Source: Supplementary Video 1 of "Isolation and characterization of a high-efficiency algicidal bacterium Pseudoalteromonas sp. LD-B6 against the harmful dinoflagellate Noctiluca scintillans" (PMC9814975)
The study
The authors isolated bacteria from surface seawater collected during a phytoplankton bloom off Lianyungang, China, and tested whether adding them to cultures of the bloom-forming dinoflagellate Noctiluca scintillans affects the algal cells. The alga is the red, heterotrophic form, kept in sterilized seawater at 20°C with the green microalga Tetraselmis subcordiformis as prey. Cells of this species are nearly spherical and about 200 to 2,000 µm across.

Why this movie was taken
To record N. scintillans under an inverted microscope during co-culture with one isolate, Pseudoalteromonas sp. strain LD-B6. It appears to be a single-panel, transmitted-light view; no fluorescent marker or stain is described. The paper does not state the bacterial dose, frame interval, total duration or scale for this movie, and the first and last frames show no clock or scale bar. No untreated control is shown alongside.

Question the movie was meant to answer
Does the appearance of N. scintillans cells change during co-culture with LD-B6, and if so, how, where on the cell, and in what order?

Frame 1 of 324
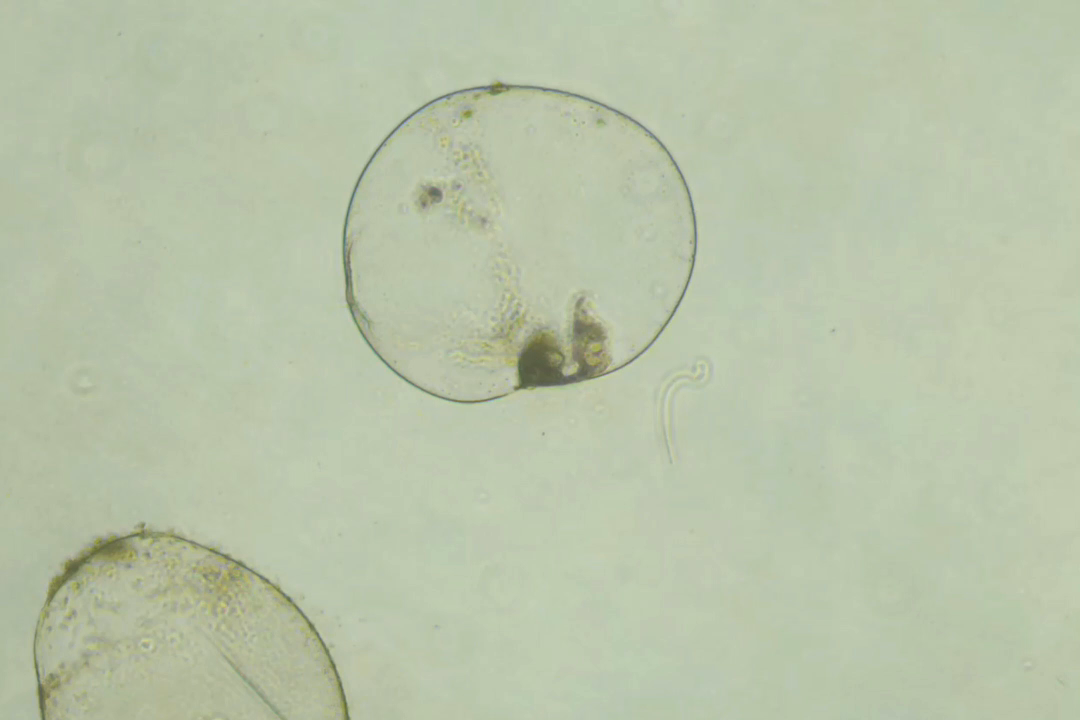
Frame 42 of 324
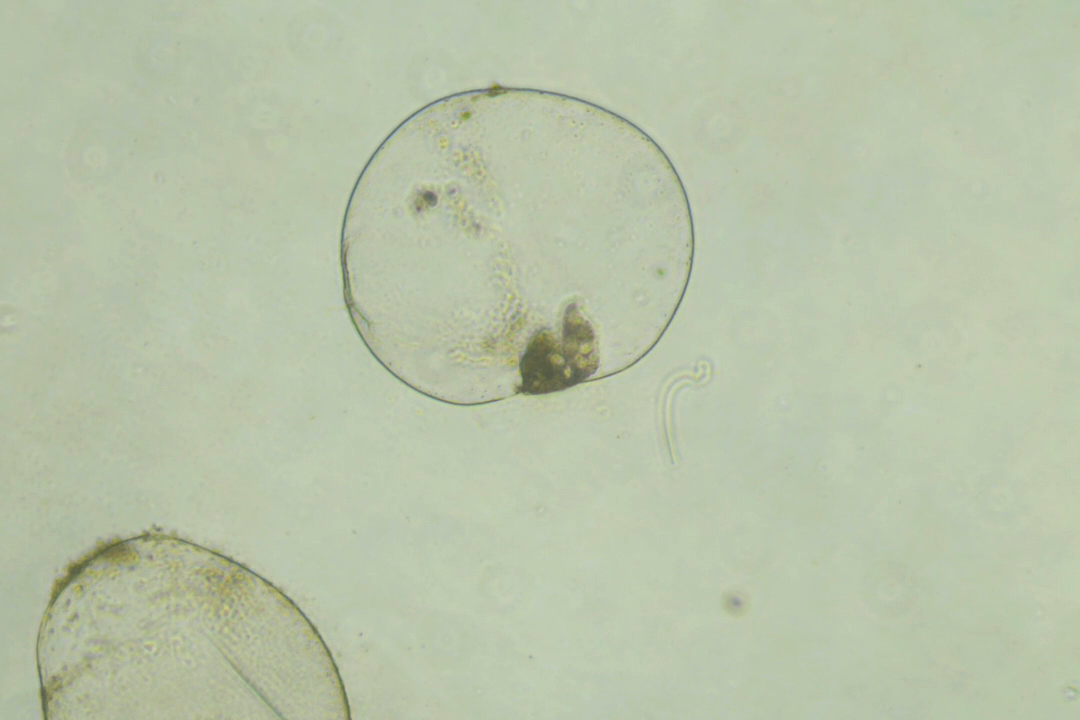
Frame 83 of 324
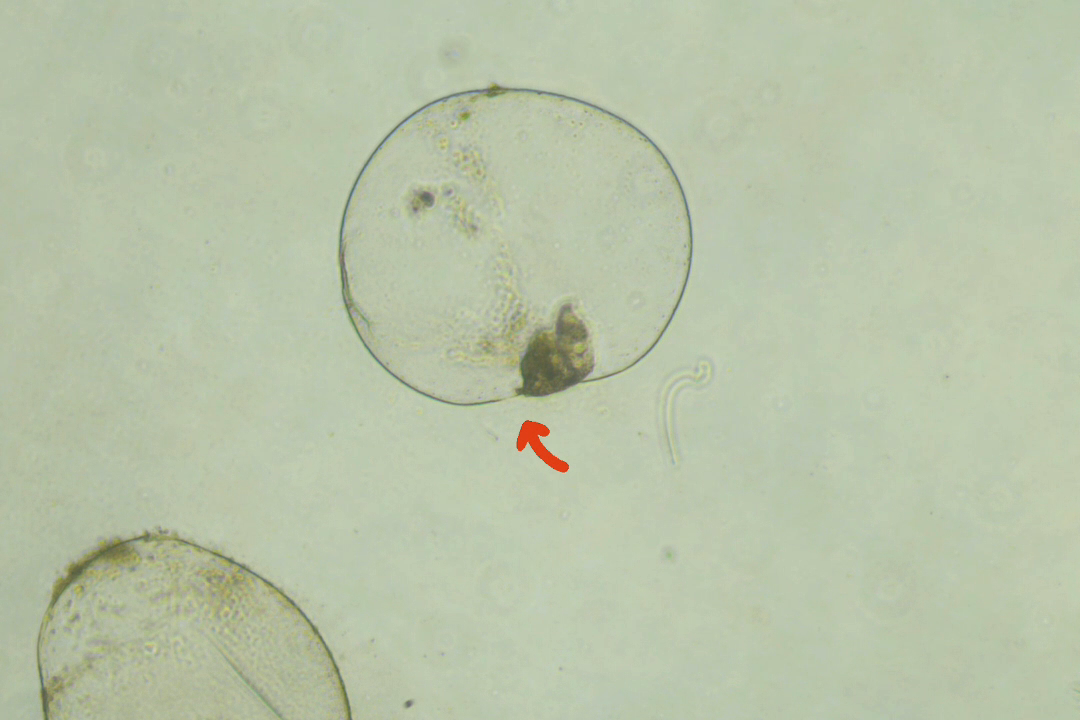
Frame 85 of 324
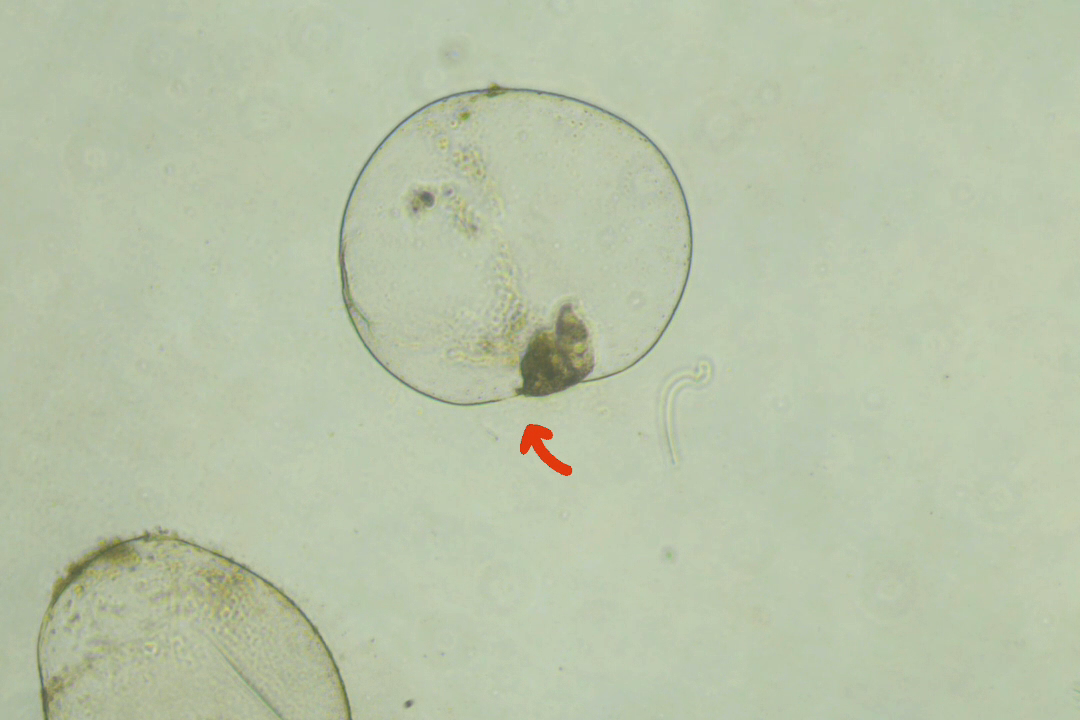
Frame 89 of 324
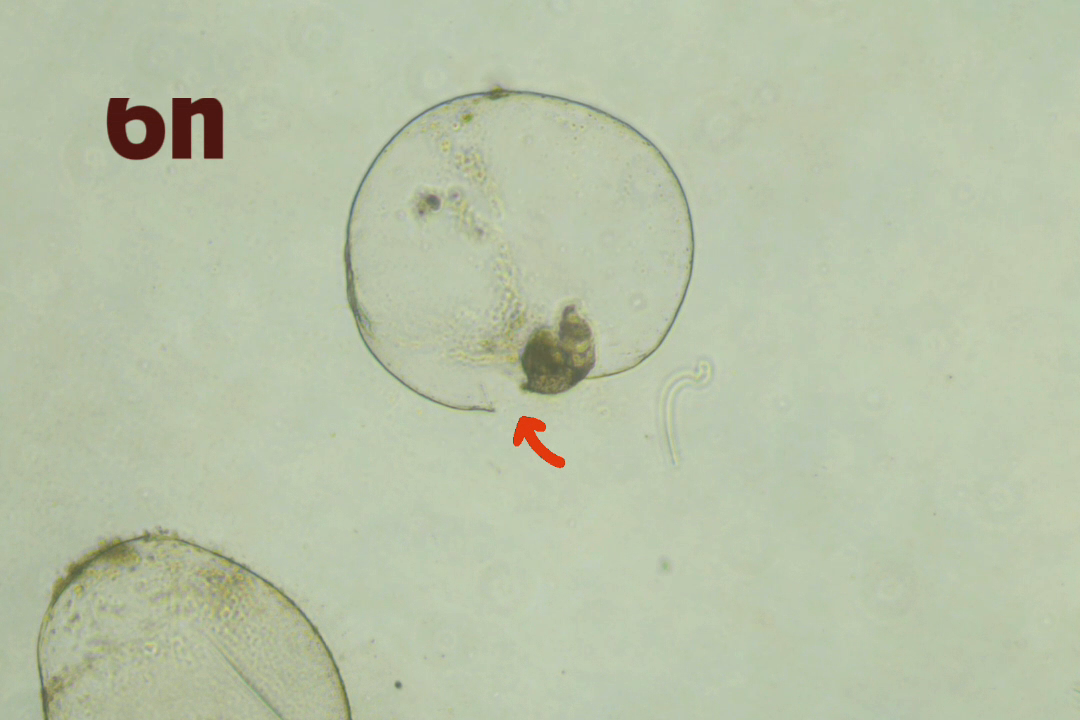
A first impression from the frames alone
Oral cytoplasm gathers and the adjoining margin thins before the opening. The cleft between the two oral lobes is open in frames 1-28, narrows and closes around frames 37-42, and the outer lobe then stands away from the margin on its own side. A pale stretch of margin at the other corner lengthens up to about frame 80, and the pellicle opens there. Cell diameter barely changes meanwhile. This is a visible precursor that predicts the failure site. Contractile fibres are known around the Noctiluca mouth, so a contraction that concentrates load on fewer attachments is plausible, but enzymatic weakening or ordinary feeding movement could look the same.

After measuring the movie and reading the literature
Pale strip lengthens at mouth before bursting
In the one giant plankton cell filmed with an algae-killing bacterium, the dark mass at the mouth drew together while a pale strip of cell edge beside it doubled in length, and 40 to 50 frames later the cell surface tore open there; what links these events is untested.

What is untested comes first. This is one cell and one rupture, with no untreated cell and no second movie, so neither prediction nor cause can be tested here. The one mechanical test that could be run, whether the strip is stretched as material, did not come out in favour.

A Noctiluca cell is a large, nearly empty balloon with most of its cytoplasm packed at the mouth. The first reader proposed that oral cytoplasm gathered and neighbouring margin thinned before this cell opened. In 1 of 1 cell the movement is real. Two dark lobes draw together: the bright area enclosed in the mass falls from 463 to 190 px2, and the right end of its contact with the margin retreats 20 px. At the opposite corner a pale strip grows from 6.5 to 14.2 px. Contrast elsewhere on the traced margin does not change, 60.7 to 60.3, and cell size is constant. The pellicle is whole in frame 85 and open in frame 86 at the strip, with recoil in one frame.

Details differ from the first account. The strip is already pale in frame 1. The cleft narrows without closing by frame 42. Contact, enclosed area and strip reach half-change at frames 34-35, with overlapping ranges, and bulging follows at 37. Little changes after frame 60, so the tear follows a plateau of 40-50 frames.

I first read dots inside the margin as a plate sliding away and stretching the strip. Measured along the margin, they move unequally, and one passes the dark-pale boundary. They are not reliable marks on the pellicle; stretching, sliding layers and exposure of a thin lip all remain open. Right-hand pellicle moves towards the mouth, as contraction would produce, while the left side moves away. Since strip and oral mass change together, the movie cannot say which drives the other. Cultures without bacteria keep their numbers for 12 h, so bursting is unusual, but this says nothing about whether healthy mouths move in this way.

Text passages read in the paper report a break at 6 h that expands; Figure 1 shows only 0 and 12 h. The nearest paper opened, on Karenia, describes partial breaking, then swelling and bursting. Older Noctiluca work was not reachable. What is left as new is a timed local sequence before rupture in a single cell. Filming many treated and untreated feeding cells would decide whether strip length forecasts opening.

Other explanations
1. Chemical weakening first (bacterial products soften the strip, and oral mass shifts as a result); about 25%. For: cell-free supernatant kills as well as whole culture, with about 90% loss at 12 h, and controls stay near 10 cells per mL (Figure 5). The strip grows slightly before the main step (6.5 to 9 px by frame 28). Against: the strip does not lead the oral movement measurably (35, range 34-37, against 34, range 32-35).
2. Ordinary feeding or digestive movement beside a naturally thin mouth lip, with the tear unrelated to the movement; about 20%. For: the pale strip is present at frame 1, and vacuole-like spots fill the lobes. Against: the changes persist to the tear instead of reversing. Untreated cultures keep their numbers for 12 h (Figures 3 and 5), so bursting is not usual, but that says nothing about mouth movement.
3. A small roll or sliding of surface layers showing more of a thin lip in profile; about 13%. For: dots slide past the dark-pale boundary, and the oral mass drops several px. Against: interior strands and top particle move 2 px or less; width and height constant.
4. Focus, drift or compression artefact; under 2%.

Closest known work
Nearest opened: PMC9241683 (passages read), Pseudoalteromonas on Karenia mikimotoi: lysis starts with partial breaking of the membrane, then swelling and bursting. Same: a local break comes first. Differs: another species, no mouth, fixed time points, no movement measured before the break, and swelling, which is absent here.
PMC9814975 (source; passages read): same movie, reports the break at 6 h and expansion. Left as new: the episode about 40-50 frames before the break and its place beside the oral mass, in 1 cell.
PMC10301915 (passages read): Noctiluca lysis with Alexandrium minutum; counts, no such sequence in the passages returned.
PMC5548927 and PMC9723592 (passages read): Noctiluca physiology; nothing on mouth mechanics or rupture in the passages returned.
Not read: Keawtawee et al. 2011 (Marinobacter salsuginis on Noctiluca), which the search did not return, and older work on Noctiluca mouth fibres and ingestion, so the contractile-fibre argument remains an unverified lead.

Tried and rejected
Dots as marks on the pellicle: in my first draft, constant spacing of one pair was read as a sliding plate with lengthening concentrated in the strip. Projection on the margin showed unequal movement and a dot crossing the dark-pale boundary, so that claim is withdrawn. The dot search used a predicted path, and one dot was lost late; frame-to-frame tracking had closure errors up to about 1.7 px.
Fixed-window bright-pixel count of the cleft: rose again from 45 to 63 late, against closure; probably caught vacuole-like spots, replaced by enclosed area.
Ellipse fit: jumped about 2% with the accepted points; replaced by width and height.
Patch tracking round the margin: scattered, used only as weak support.
Steady lengthening to frame 80, and full closure by frame 42: rejected.
Frame timing from the 6h and 7h labels: not used, because the labels are edits.

